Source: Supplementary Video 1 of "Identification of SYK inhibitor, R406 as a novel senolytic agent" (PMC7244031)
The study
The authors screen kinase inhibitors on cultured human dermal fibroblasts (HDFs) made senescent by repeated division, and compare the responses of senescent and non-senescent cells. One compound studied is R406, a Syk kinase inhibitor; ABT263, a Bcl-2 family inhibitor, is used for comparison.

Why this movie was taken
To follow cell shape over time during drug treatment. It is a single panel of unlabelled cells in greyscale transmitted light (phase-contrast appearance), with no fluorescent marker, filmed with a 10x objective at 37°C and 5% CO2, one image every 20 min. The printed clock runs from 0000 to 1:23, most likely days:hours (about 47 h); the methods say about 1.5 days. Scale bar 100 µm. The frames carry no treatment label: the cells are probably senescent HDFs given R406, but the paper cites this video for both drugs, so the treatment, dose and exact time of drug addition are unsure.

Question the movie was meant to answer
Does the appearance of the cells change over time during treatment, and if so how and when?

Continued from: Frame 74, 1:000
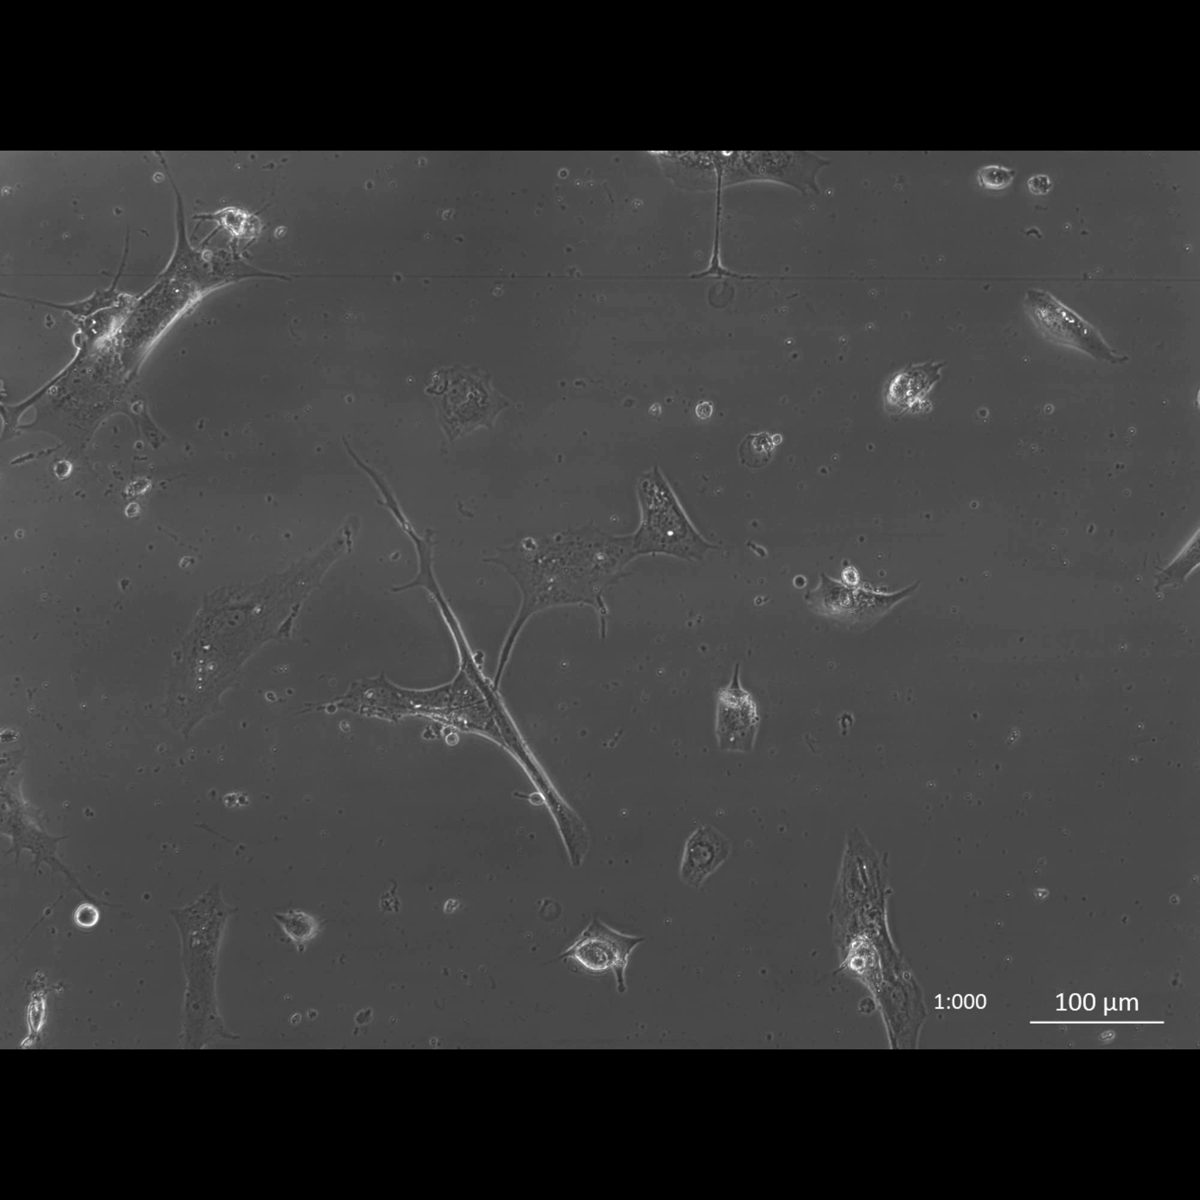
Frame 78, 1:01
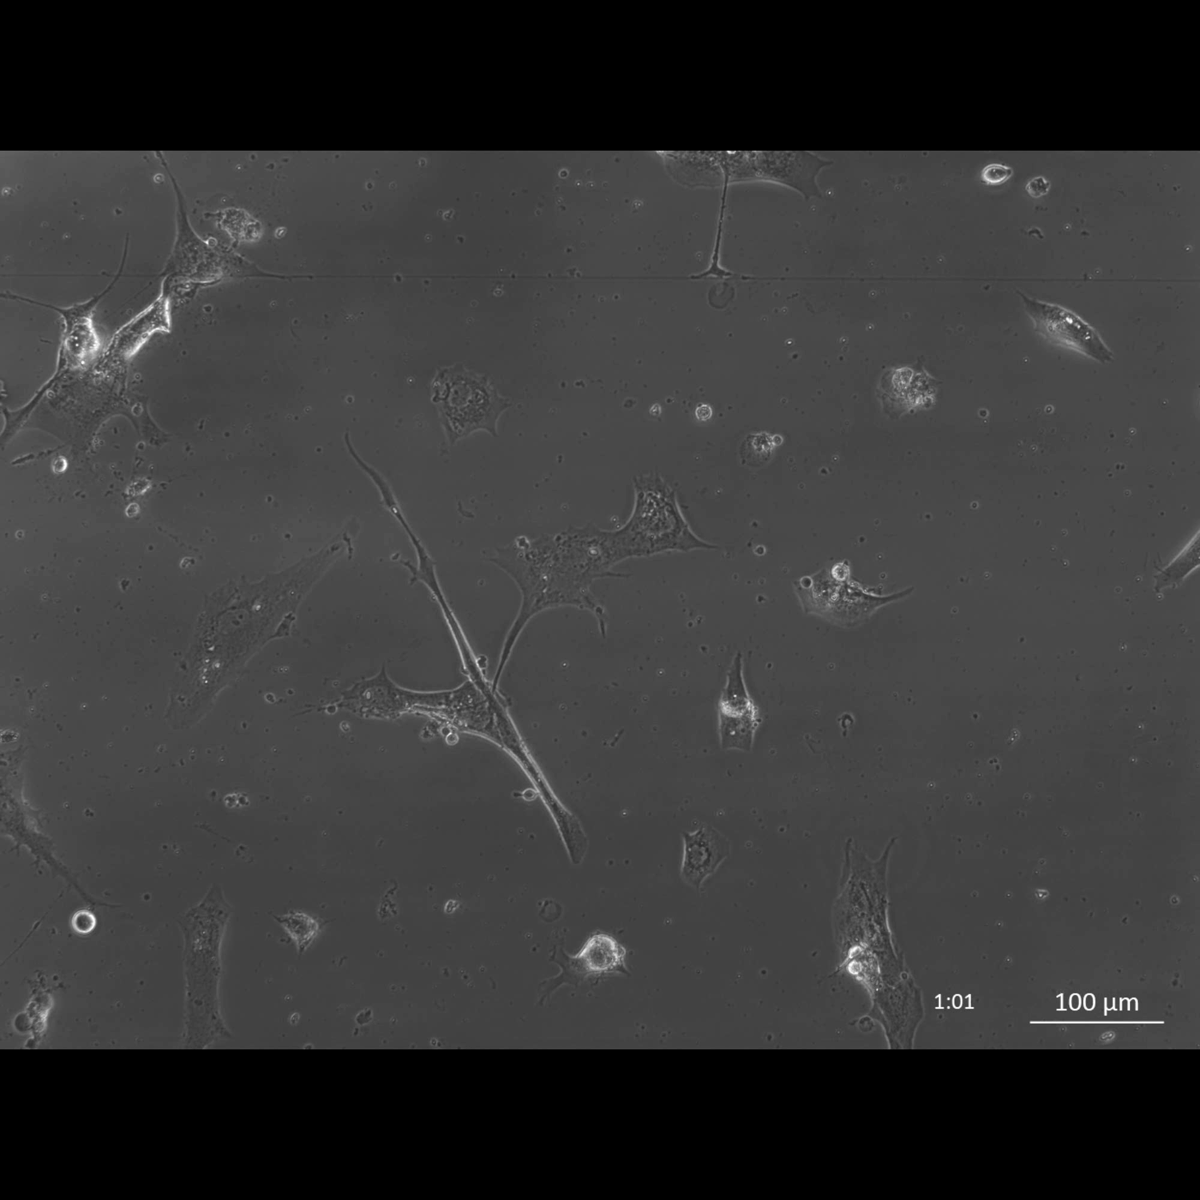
The fibroblasts are still trading grip for contraction cell by cell a day into the recording, and collapse remains faster than repair. In the upper-left group, an elongated cell loses its lower hold and shrinks within about 20 minutes into a beaded, refractile body. Its edge then smooths into an angular shape still tied to the group, probably as the cortex takes up slack against remaining adhesions. Its left neighbour rounds late, yet its long processes stay anchored.

The refractile, spiky cell above them flattens over about 40 minutes. The oval cell at the upper right, which until now put out sheets without flattening, also spreads into a thin, ruffled disc, so its heavy blebbing was survivable. The bottom-centre cell pulls in most of its sheet within 20 minutes, then about 40 minutes later pushes a new thin lobe out on the opposite side while its body stays round: repeated reversals in one cell suggest unstable adhesion rather than a step toward death.

The re-spread central cell lengthens its upper spike and narrows, possibly polarising. The small ballooned body remains inert.

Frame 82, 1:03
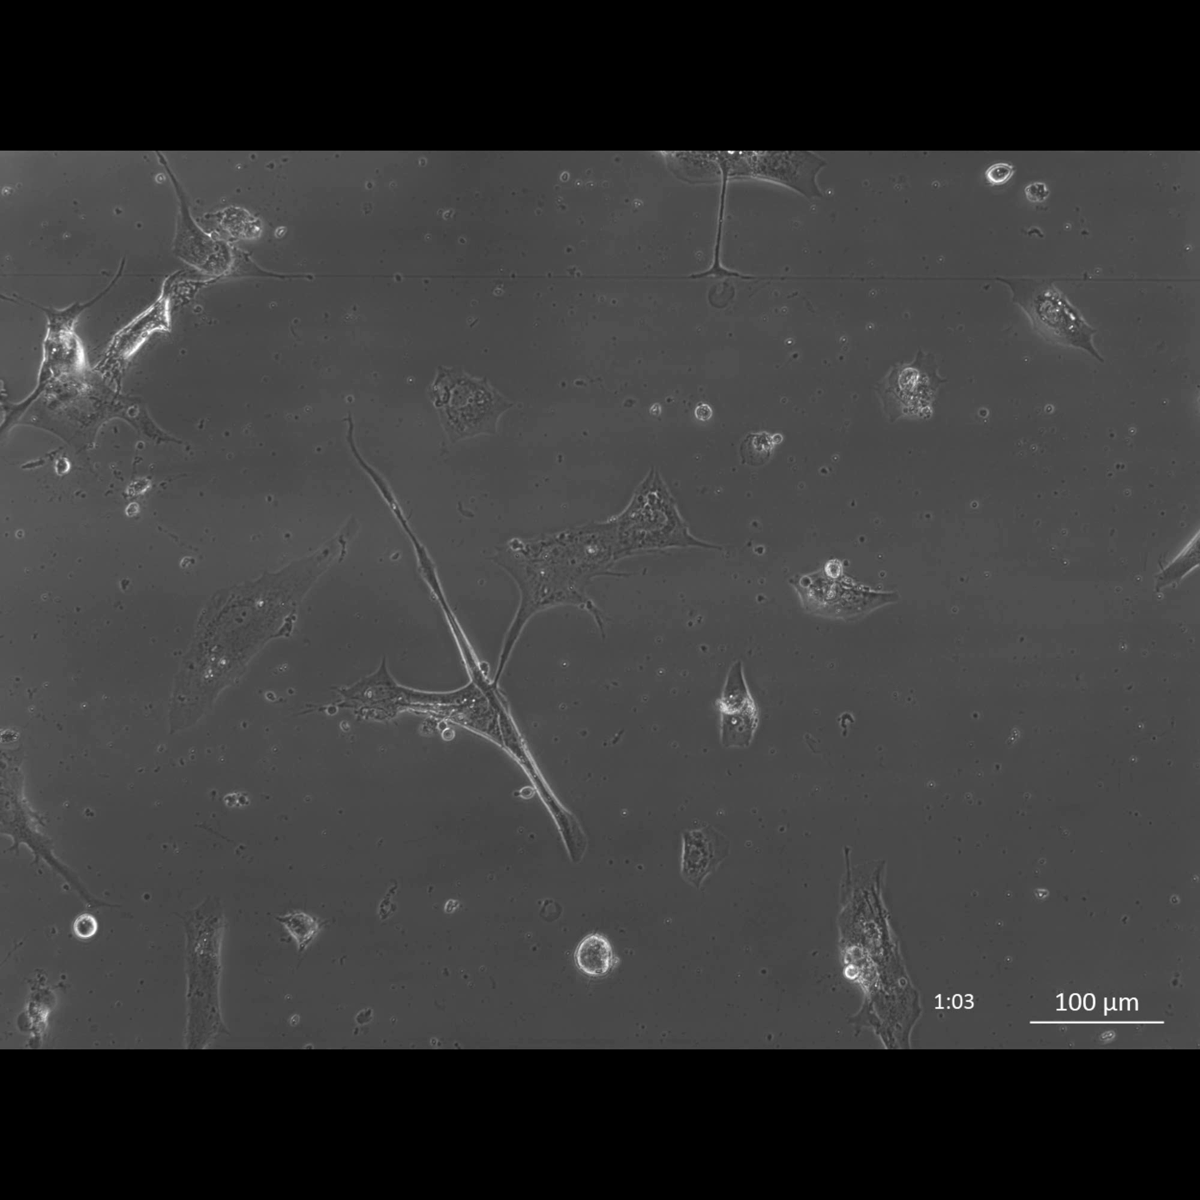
The fibroblasts keep rebalancing grip and contraction, with adjustments mostly local to one edge or process. The bottom-centre cell first broadens again, then draws in its lobe and by clock 1:03 becomes a smooth, refractile sphere without visible spikes. This is its most complete rounding so far, probably with few remaining adhesions; mitotic rounding is possible but unproven, and its earlier recoveries argue against calling it dead.

In the chain, the long slender cell loses its side branch within about 20 minutes, then its upper tip thins and reaches farther outward. Abandoning one process while keeping the main axis fits selective adhesion turnover. The upper-right spindle flattens and extends a thin process, whereas the lower-right cell withdraws margin between its prongs and the spread partner of the joined pair shortens its arm.

In the upper-left group, the topmost cell pulls in its edge late, but its processes stay anchored. The two thick cells below remain contracted, and the small ballooned body remains inert.

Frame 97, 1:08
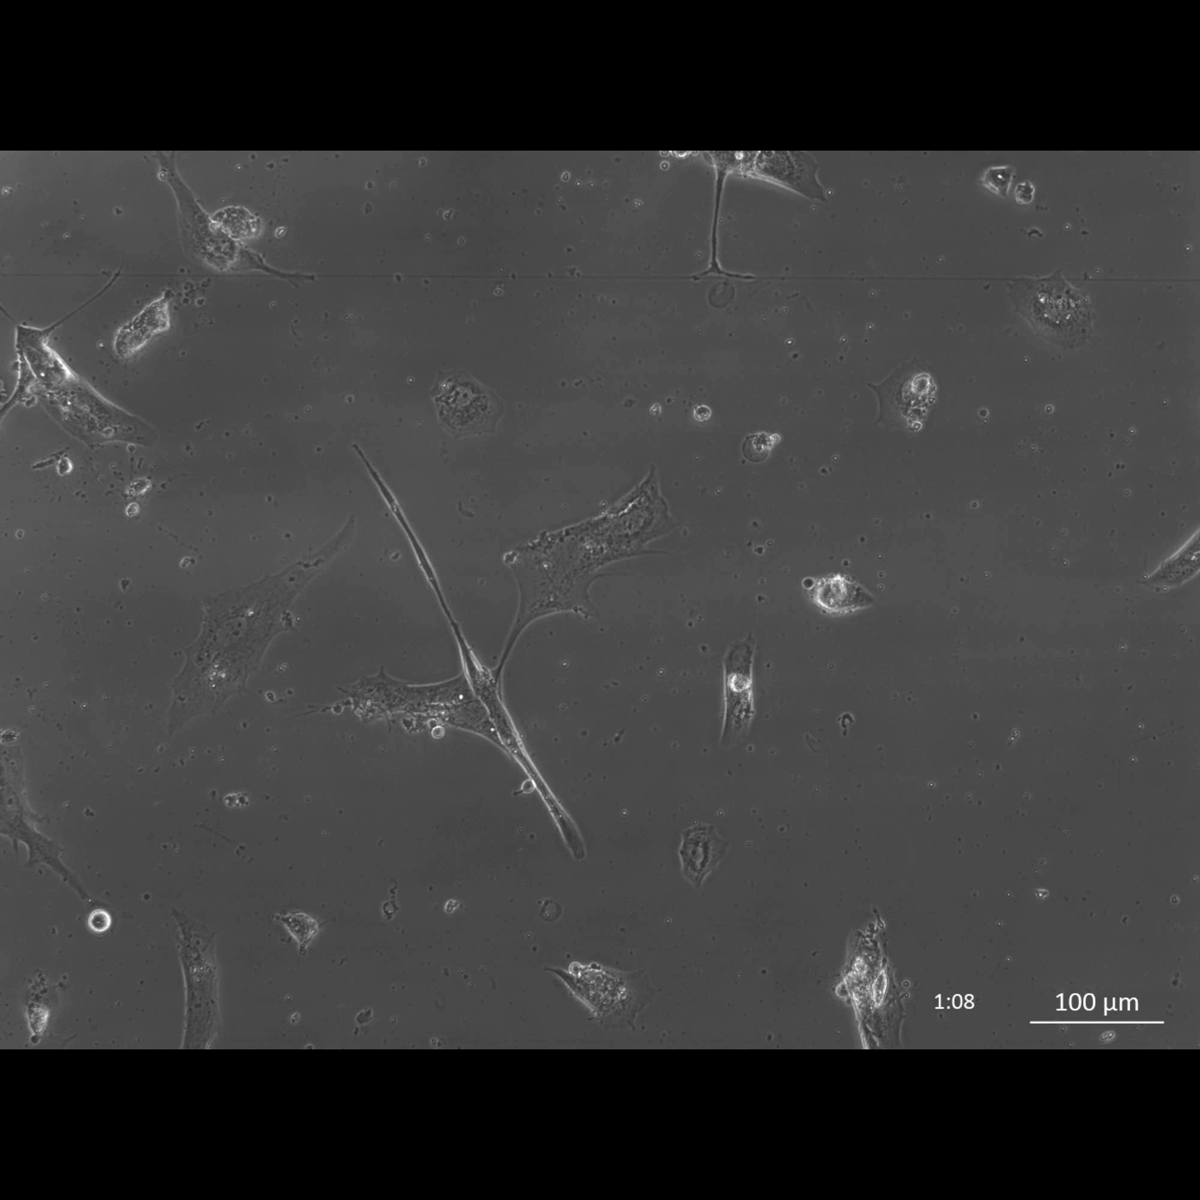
The fibroblasts keep cycling between grip and release, and even the most complete rounding proves reversible. The bottom-centre sphere persists past 1:04, then flattens within about 40 minutes into one angular cell and is still spread at 1:08, with blebs along its edge. No second cell appears, so the mitotic rounding I raised earlier is now unlikely.

The re-spread central cell further supports polarisation: it fills the space between its upper prongs with a thin sheet around 1:06, lengthening around its central body, probably as actin protrusion advances between adhesions.

Contraction wins elsewhere. In the lower-right group, which holds more than one cell, a bright lens-shaped body emerges at about 1:04 as the upper prongs draw in and leave bits behind. The joined pair gradually compacts as its arm shortens. The slender cell's upper tip curls, pulls in by roughly 45 µm, then regrows about 20 µm as a thin tip by 1:08, while its lower end holds.

In the upper-left group, the contracted, refractile cell loses its last ties near 1:07, and within about 40 minutes dims to an isolated, granular oval. Loss of its bright rim could mean membrane failure, though thinning is possible. The upper-right spindle broadens late as its pointed ends disappear.

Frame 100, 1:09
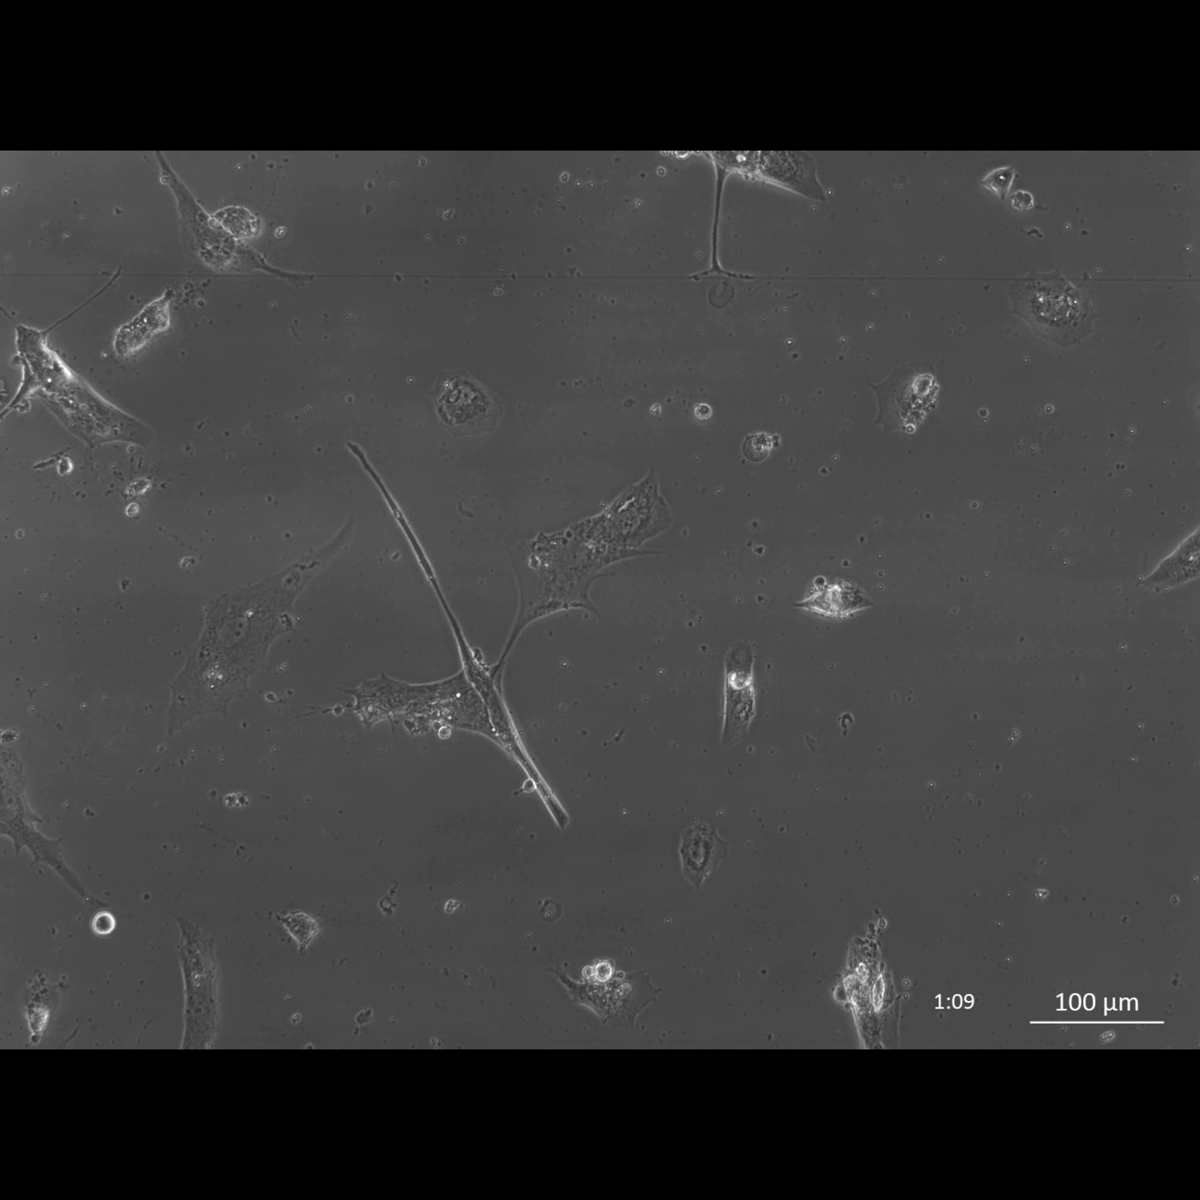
The fibroblasts keep adjusting single edges and ends; no cell collapses fully or newly flattens during this hour. The slender cell in the central chain loses the hold I had described at its lower end. That blunt foot narrows and retreats by about 25 µm, roughly half of it in the first 20 minutes and the rest more slowly, while the upper tip holds. Slowing without a stop suggests the contracting end is releasing adhesions that resist it.

The compact joined pair right of centre does the opposite: its rounded side draws out into a second point, joined to the first by a straight lower edge. It is probably re-anchoring at two ends under tension, though its body remains thick.

In the bottom-centre cell, small blebs give way to prominent bright spheres over one side while the rest stays attached with angular margins, consistent with locally weak cortex under actomyosin pressure. The re-spread central cell stays flat, the refractile body it carries now lying over a thin sheet. Neither cell shows evidence of death.

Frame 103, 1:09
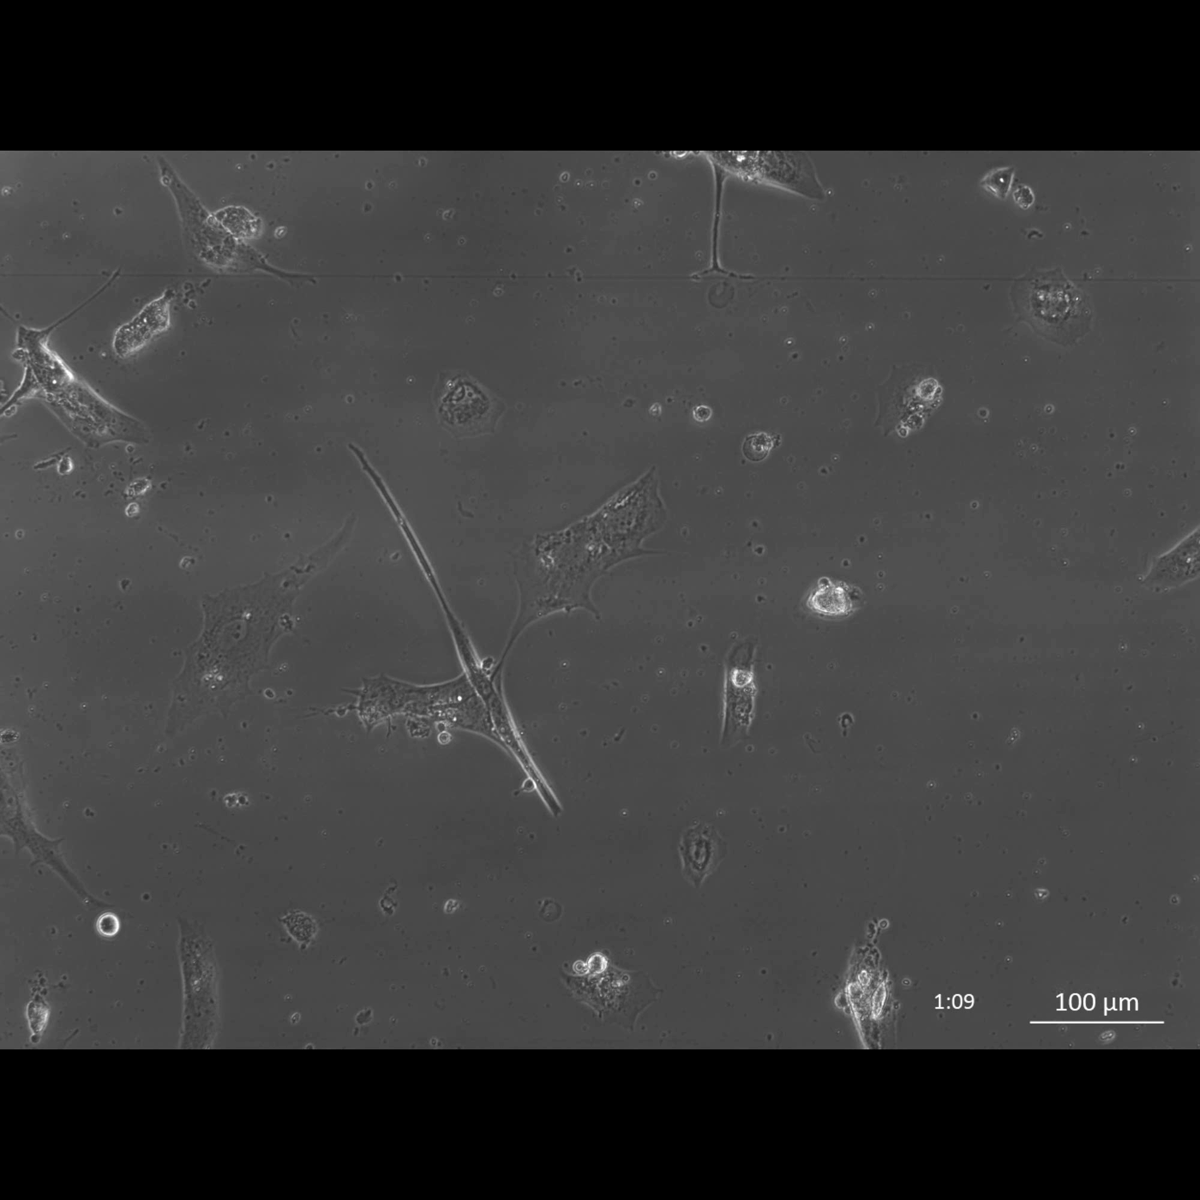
The fibroblasts keep making local adhesion changes, and one attempted re-anchoring fails. The compact joined pair right of centre first keeps both points, then withdraws the newer one and shrinks the other to a thin skirt, its body ending as a smooth-edged dome. Its new anchorage was at best a brief hold, probably overcome by cortical tension.

The slender cell's lower tip creeps back roughly another 10 µm. Meanwhile a thicker stretch appears above the junction, advances up the arm and smooths into a taper. The upper tip barely moves, so actomyosin may be shifting cytoplasm toward the end that still grips.

The bottom-centre cell withdraws its left-hand spikes but stays spread on the other side, its large blebs persisting. The small cell at lower left loses its bright, pointed edge and becomes a low granular disc; this may be flattening, or loss of refractility in a failing cell. Most broad cells hold their shape, and no clear new death appears.

